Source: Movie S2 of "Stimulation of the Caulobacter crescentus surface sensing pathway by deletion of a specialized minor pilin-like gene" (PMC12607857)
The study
The authors screened transposon mutants for resistance to φCbK, a phage that needs pili to infect, and picked out the gene cpaL. They deleted it and studied pili, surface attachment and holdfast, the adhesive that fixes cells to surfaces.

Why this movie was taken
To look at pilus behaviour in living cells lacking cpaL; Movie S1 is the matching movie of the parent strain. Cells are non-synchronized ΔcpaL in the NA1000 pilA-cys background, where the major pilin PilA carries an added cysteine. The dye AF488-maleimide (green) binds that cysteine, marking pilus filaments; labelled pilins brought back into the cell make the cell body fluoresce. No retraction blocker is mentioned for this movie. Cells lie on an agarose pad. Five separate green fluorescence panels are shown, each with a white scale bar of unstated length. The methods give one image every 3 s for 1 min; no clock is printed, and whether the panels share the same timing is not stated.

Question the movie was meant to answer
Do cells without cpaL show labelled pili, and how, if at all, do these change over time?

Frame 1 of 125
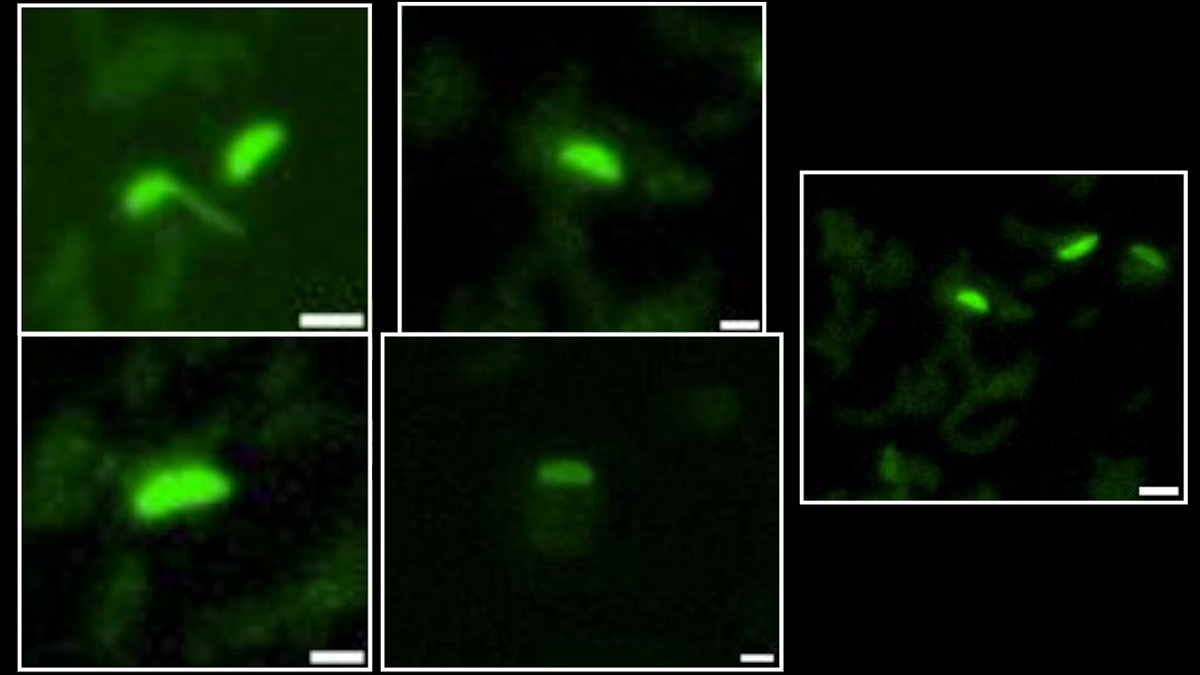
These ΔcpaL Caulobacter cells can still build a pilus: in one, a single PilA-labelled filament about a third longer than the cell body projects from one end. From other work, Caulobacter's tight adherence (Tad) pili form at the flagellated pole of swarmer cells. The motor ATPase CpaF drives both extension, by adding PilA subunits from the inner membrane, and retraction, by returning them there. Pilus cycling lets the cell probe surfaces, and contact that resists retraction can prompt holdfast synthesis. φCbK also exploits pili, so phage resistance in a cpaL mutant could reflect absent or scarce pili, or pili that the phage cannot use. Pili that merely cannot retract would be a weaker explanation, because retraction is reported not to be essential for φCbK infection (PMC11300603).

The movie tests whether pili lengthen and shorten without CpaL. The dye should reach mainly cysteines exposed outside the cell, so the strongly fluorescent bodies, including several with no resolvable filament, suggest that labelled pilins were brought back in before filming. That points to earlier retraction, although one frame cannot show movement, and some dye may have entered leaky cells. Neighbouring cells are much dimmer, as expected if only some of a non-synchronized population is at the piliated stage, though some are also out of focus. The filament's tip is now the thing to follow.

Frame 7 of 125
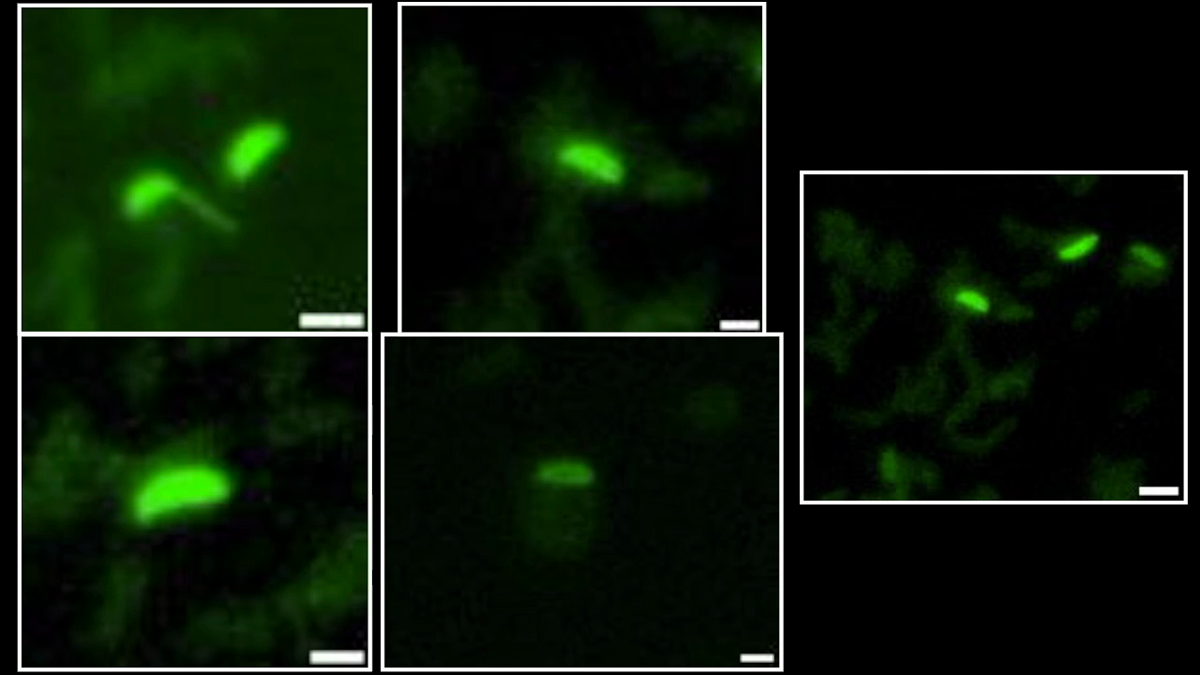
The piliated ΔcpaL cell may be starting to retract its pilus: the PilA-labelled tip lies slightly nearer the pole than before, by roughly a tenth of the filament's length, while the base stays put. If this is retraction, CpaF is probably working in its disassembly mode, with pilins leaving the filament at its base and returning to the inner membrane, so the whole filament is drawn in and its free tip approaches the cell. The filament also looks a little straighter. That could reflect tension if its far end were held by the agarose, but a small swing or a tip tilting out of focus would look similar, so one small step does not settle it.

No other bright cell shows a clear filament emerging, and their body signal is essentially unchanged. Continued shortening toward the same pole would separate motor-driven retraction from drift.

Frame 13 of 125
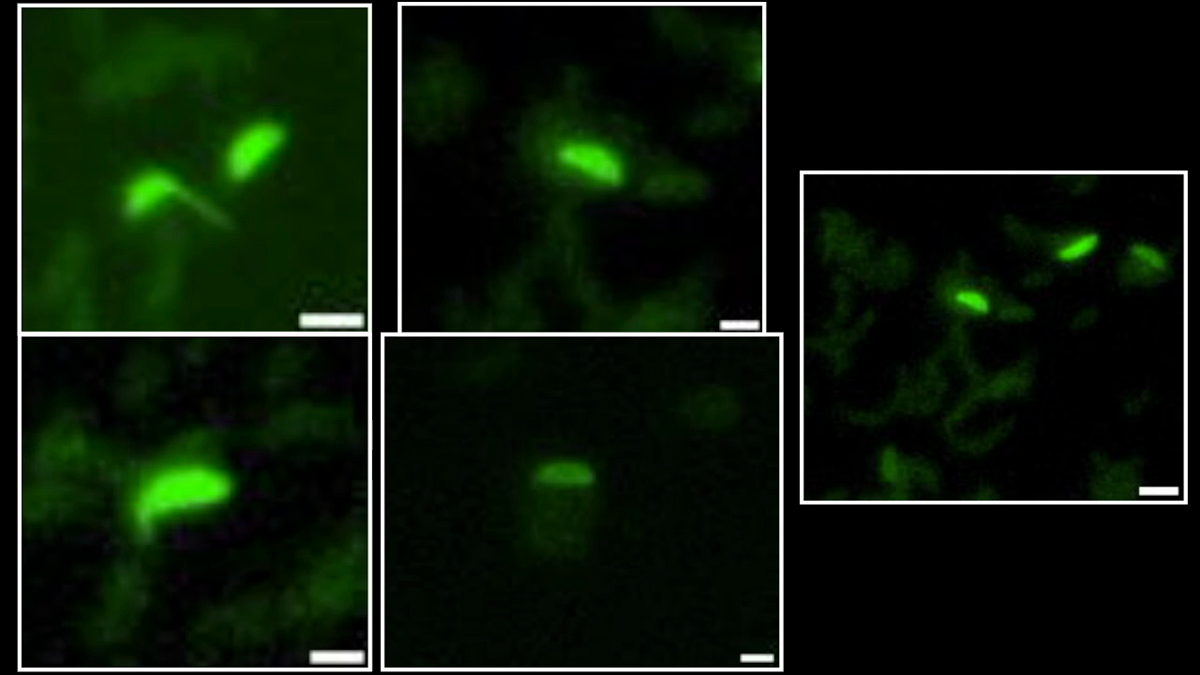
A second ΔcpaL cell now appears to be extending a pilus: a short PilA-labelled stub, roughly a quarter of the body length, projects from one pole where there was only a slight nub before. The body stays in place, so drift of the cell does not explain it. CpaF is probably driving assembly here, feeding pilins from the inner membrane into the filament base. Because the stub is labelled, the cell is probably rebuilding it from pilins labelled during an earlier extension and then retracted, which would mean that pilin recycling works without CpaL. A pilus already present but swinging into focus from under the cell could look similar, so continued lengthening is the test.

The pilus of the first cell has shortened again by a step like the last one, a little under a tenth of its length, with the tip coming back along the same line. Two matching steps toward a fixed base favour a slow but continuing retraction over a chance swing, though the total change is still small. The other bright cells show no clear new filament.

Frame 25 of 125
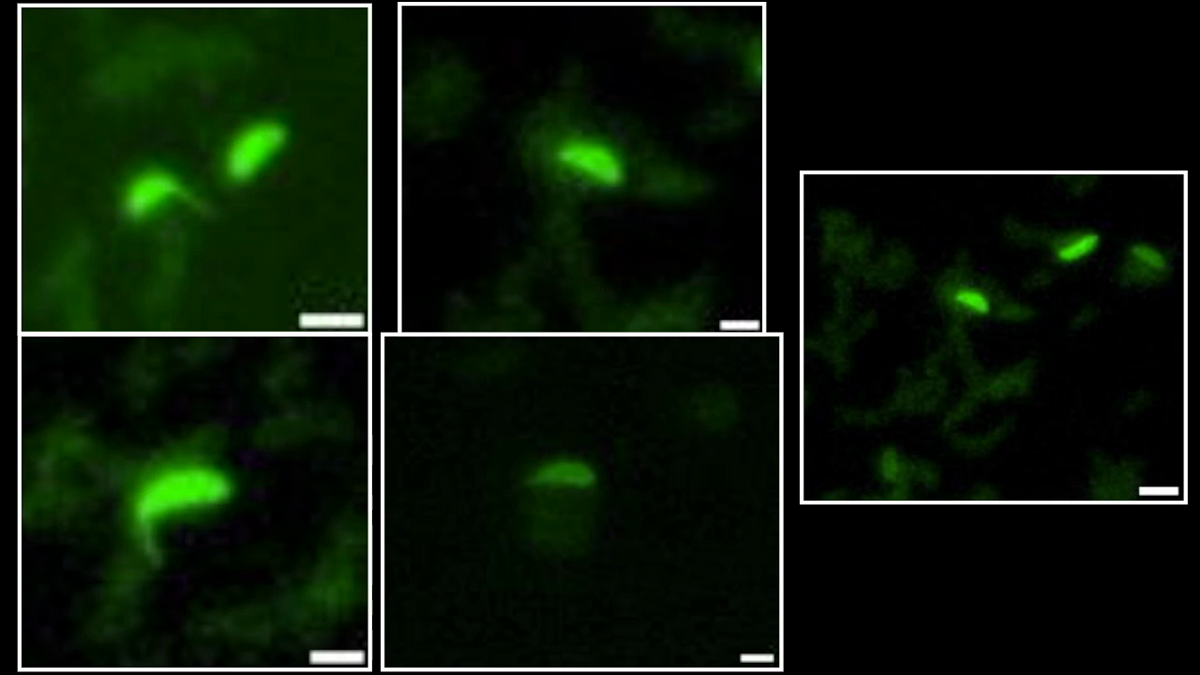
The first ΔcpaL cell is now convincingly retracting its pilus: the PilA-labelled filament has lost about a third of its length since the last note, with the tip drawn toward the pole along the same line. CpaF is probably driving pilin removal at the base, so retraction does not seem to require CpaL. The filament is also fainter near its tip, so tilting out of focus may add to the apparent loss, but bleaching alone is unlikely because the cell body stays bright.

The second cell meanwhile keeps extending: its stub has roughly doubled into a thin, slightly curved filament while the body holds still. Stepwise lengthening favours assembly over a pilus swinging into focus, and its label supports reuse of recovered pilins, though not proof of it.

A third cell, in another field, now has a faint point at one pole, perhaps an emerging pilus. Absent or frozen pili therefore look less likely as a general cause of phage resistance.

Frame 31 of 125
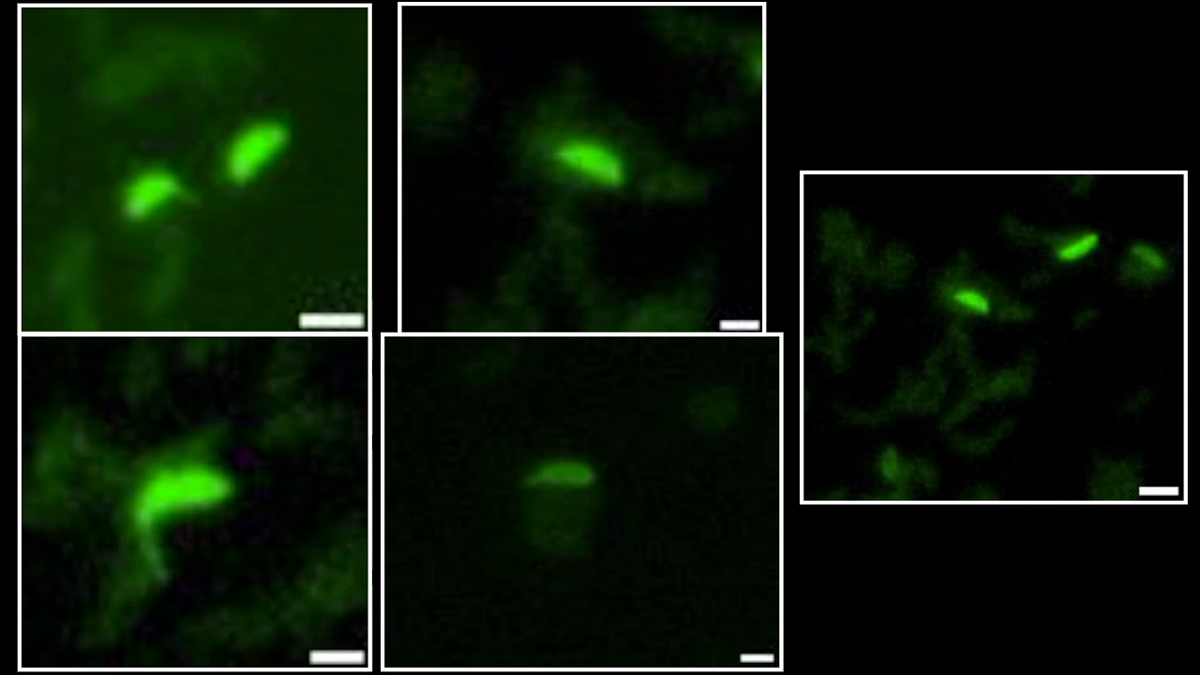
The first ΔcpaL cell has drawn in most of its pilus. The PilA-labelled filament has lost about two-fifths of what remained and is now a short spike at the same pole. The tip keeps moving toward a fixed base, which fits CpaF-driven disassembly at the base better than drift. This step is about four times the first ones, so retraction has sped up as it went. The cell body is now several percent brighter than at the start, while the bright cell beside it has not changed. Labelled pilins leaving the filament are therefore probably entering the body's membrane pool rather than being shed outside.

The second cell is still extending. Its filament has gained about another third and keeps its gentle curve, as expected if new subunits enter at the base and push the older filament outward. Continued growth further weakens the idea of a pilus swinging into focus. Both directions of the motor therefore appear to work without CpaL.

The third cell's faint polar point has lengthened into a short spike, reaching roughly a sixth of the body length beyond the original outline while the opposite pole stays put. It is probably extending a pilus too, though the spike is dim and close to the blur.

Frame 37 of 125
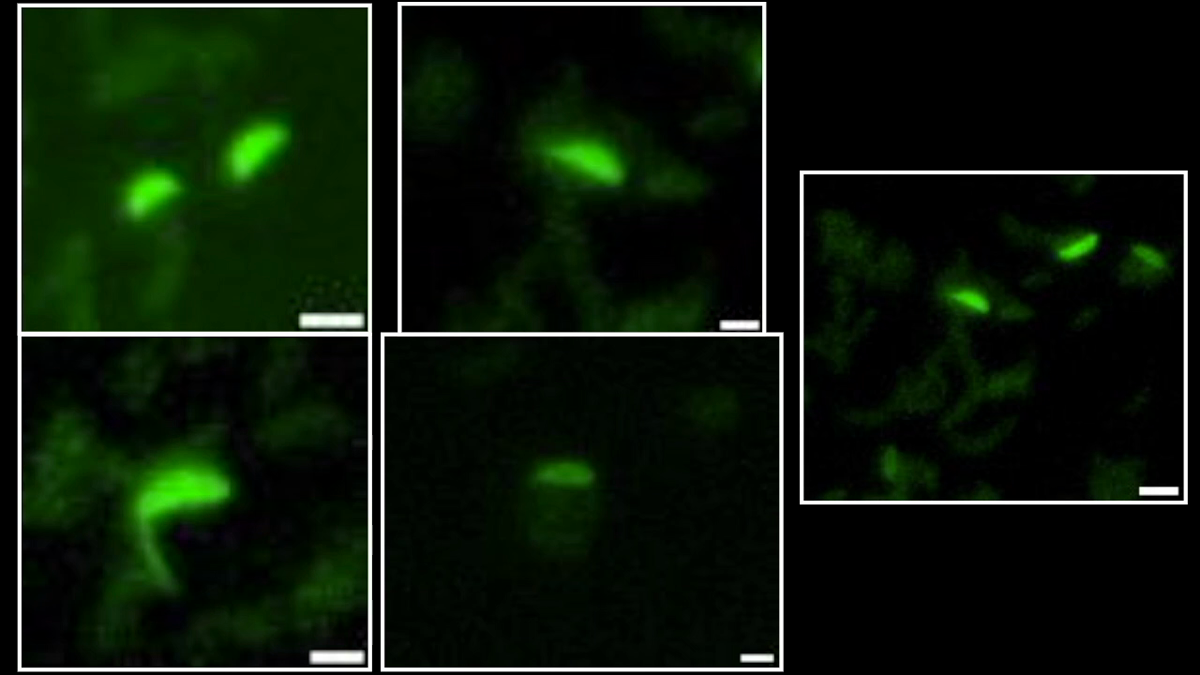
The first ΔcpaL cell has all but finished retracting its pilus: only a faint point remains where the spike was, with the body in place. The base-directed shortening leading up to this favours retraction over breakage or loss of focus, so CpaF can probably disassemble nearly a whole filament without CpaL. The body has gained brightness while the neighbouring bright cell has not, which supports return of the labelled pilins to the cell.

The second cell is still extending. Its filament has gained about another fifth at most and keeps its curve, so growth is continuing. Its body is becoming dimmer, as expected if labelled pilins move into the filament, though bleaching contributes.

The third cell's short spike has drawn back by about a tenth of the body length, leaving a nearly rounded pole. This fits a brief pilus being retracted, although so faint a spike could also fade with focus. Another cell, shown at two magnifications, now tapers to a point at one pole, perhaps the start of extension. The two views count as one event.

Cells at different phases suggest that each cycles its pili independently, though shared timing across the fields is unconfirmed.

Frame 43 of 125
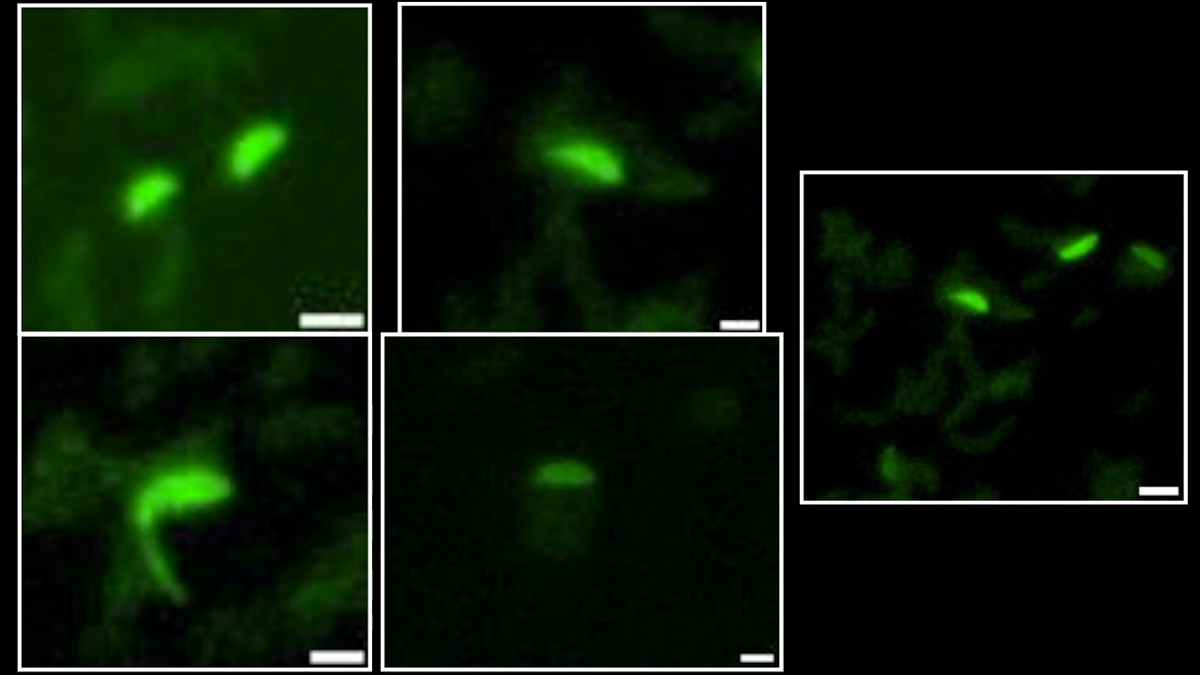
The second ΔcpaL cell is still extending its pilus: the PilA-labelled tip lies about a fifth of the filament's length farther out, while the body barely moves. CpaF is probably still adding subunits at the base, and this gain is as large as most of the earlier ones, so assembly shows no sign of tailing off. The filament is now almost as long as the cell body.

The filament also looks thicker and brighter where it leaves the pole. A second pilus emerging alongside the first could do this, but the dim neighbours have changed in sharpness too, so a focus shift is at least as likely and may account for part of the apparent growth.

The first cell has lost the last faint point at its pole, which completes its retraction, and it has not begun another visible extension. The tapered pole of the cell shown at two magnifications has kept its reach without lengthening and looks slightly blunter. A taper that lasts across images is less likely to be a flicker, but no filament has separated from the body.

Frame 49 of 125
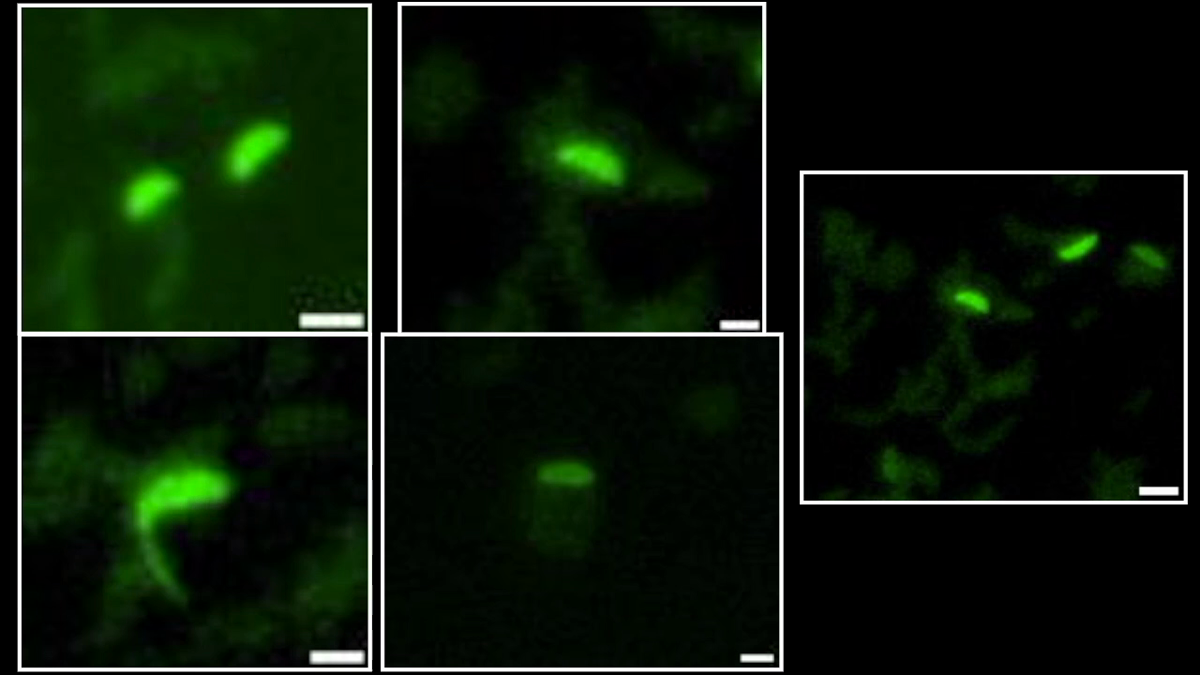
The second ΔcpaL cell has probably paused its extension. Its PilA-labelled tip has barely moved from where it was, a rather abrupt stop after a gain of about a fifth, and the curve and base are unchanged. CpaF may have stopped adding subunits, as it might before reversing, but a tip held by the agarose or hidden by blur could also look still. The thick, bright base noted last time has thinned to a single slender filament, so a focus change explains it better than a second pilus.

The cell shown at two magnifications has lost its tapered pole. That end has drawn back by about a tenth of the body length and is now rounded, while the opposite pole has not moved. I now lean back toward a short pilus that extended briefly and was retracted, though it was never resolved as a filament and a slight tilt of the cell could look the same.

The first and third cells show no new pilus, so both remain in a visibly pilus-free phase.

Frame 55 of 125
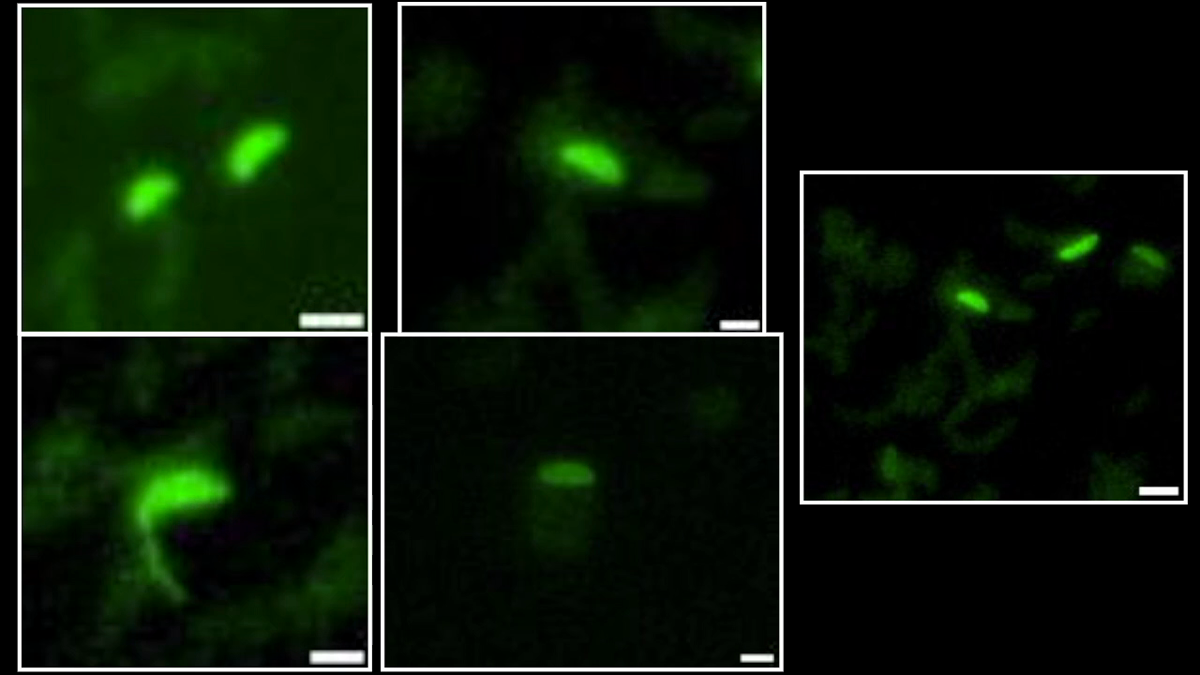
The second ΔcpaL cell is still holding its pilus extended. The PilA-labelled tip and the base are where they were, so the pause suggested last time now looks real, and CpaF is probably neither adding nor removing pilins at a net rate that can be seen. A tip stuck to the agarose could also hold the end still. The filament's smooth curve has become slightly kinked partway along, so the shaft may be flexing between a fixed base and a nearly stationary tip. Pulling against a held tip should instead straighten it, so there is no sign yet of retraction under tension, although slight defocus could also alter the apparent shape.

The cell shown at two magnifications has a slightly rounder pole at the end that drew back earlier, a change too small to count as further retraction. The first and third cells still show no new filament.

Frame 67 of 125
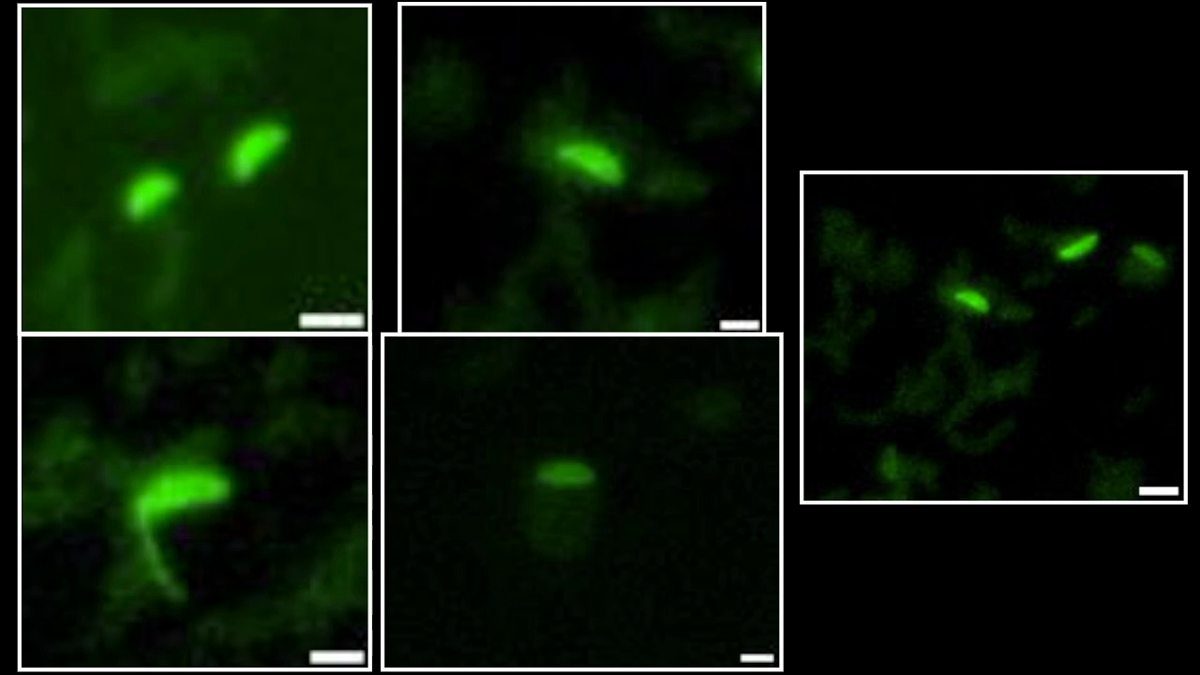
The second ΔcpaL cell is still holding its pilus out at full length. The PilA-labelled tip and the base keep their places, so the pause has now lasted across several notes, and CpaF is probably making no net change in filament length. The kink noted last time has gone and the shaft has returned to a smooth curve. The kink was therefore probably passing flexing or defocus rather than lasting slack. The body has not been drawn toward the tip, so productive retraction under load is not shown.

The cell shown at two magnifications has a slightly more tapered pole again at the end that drew back earlier. This might be a new short extension, but it is barely larger than the blur and no filament can be resolved. The other bright cells remain visibly pilus-free.

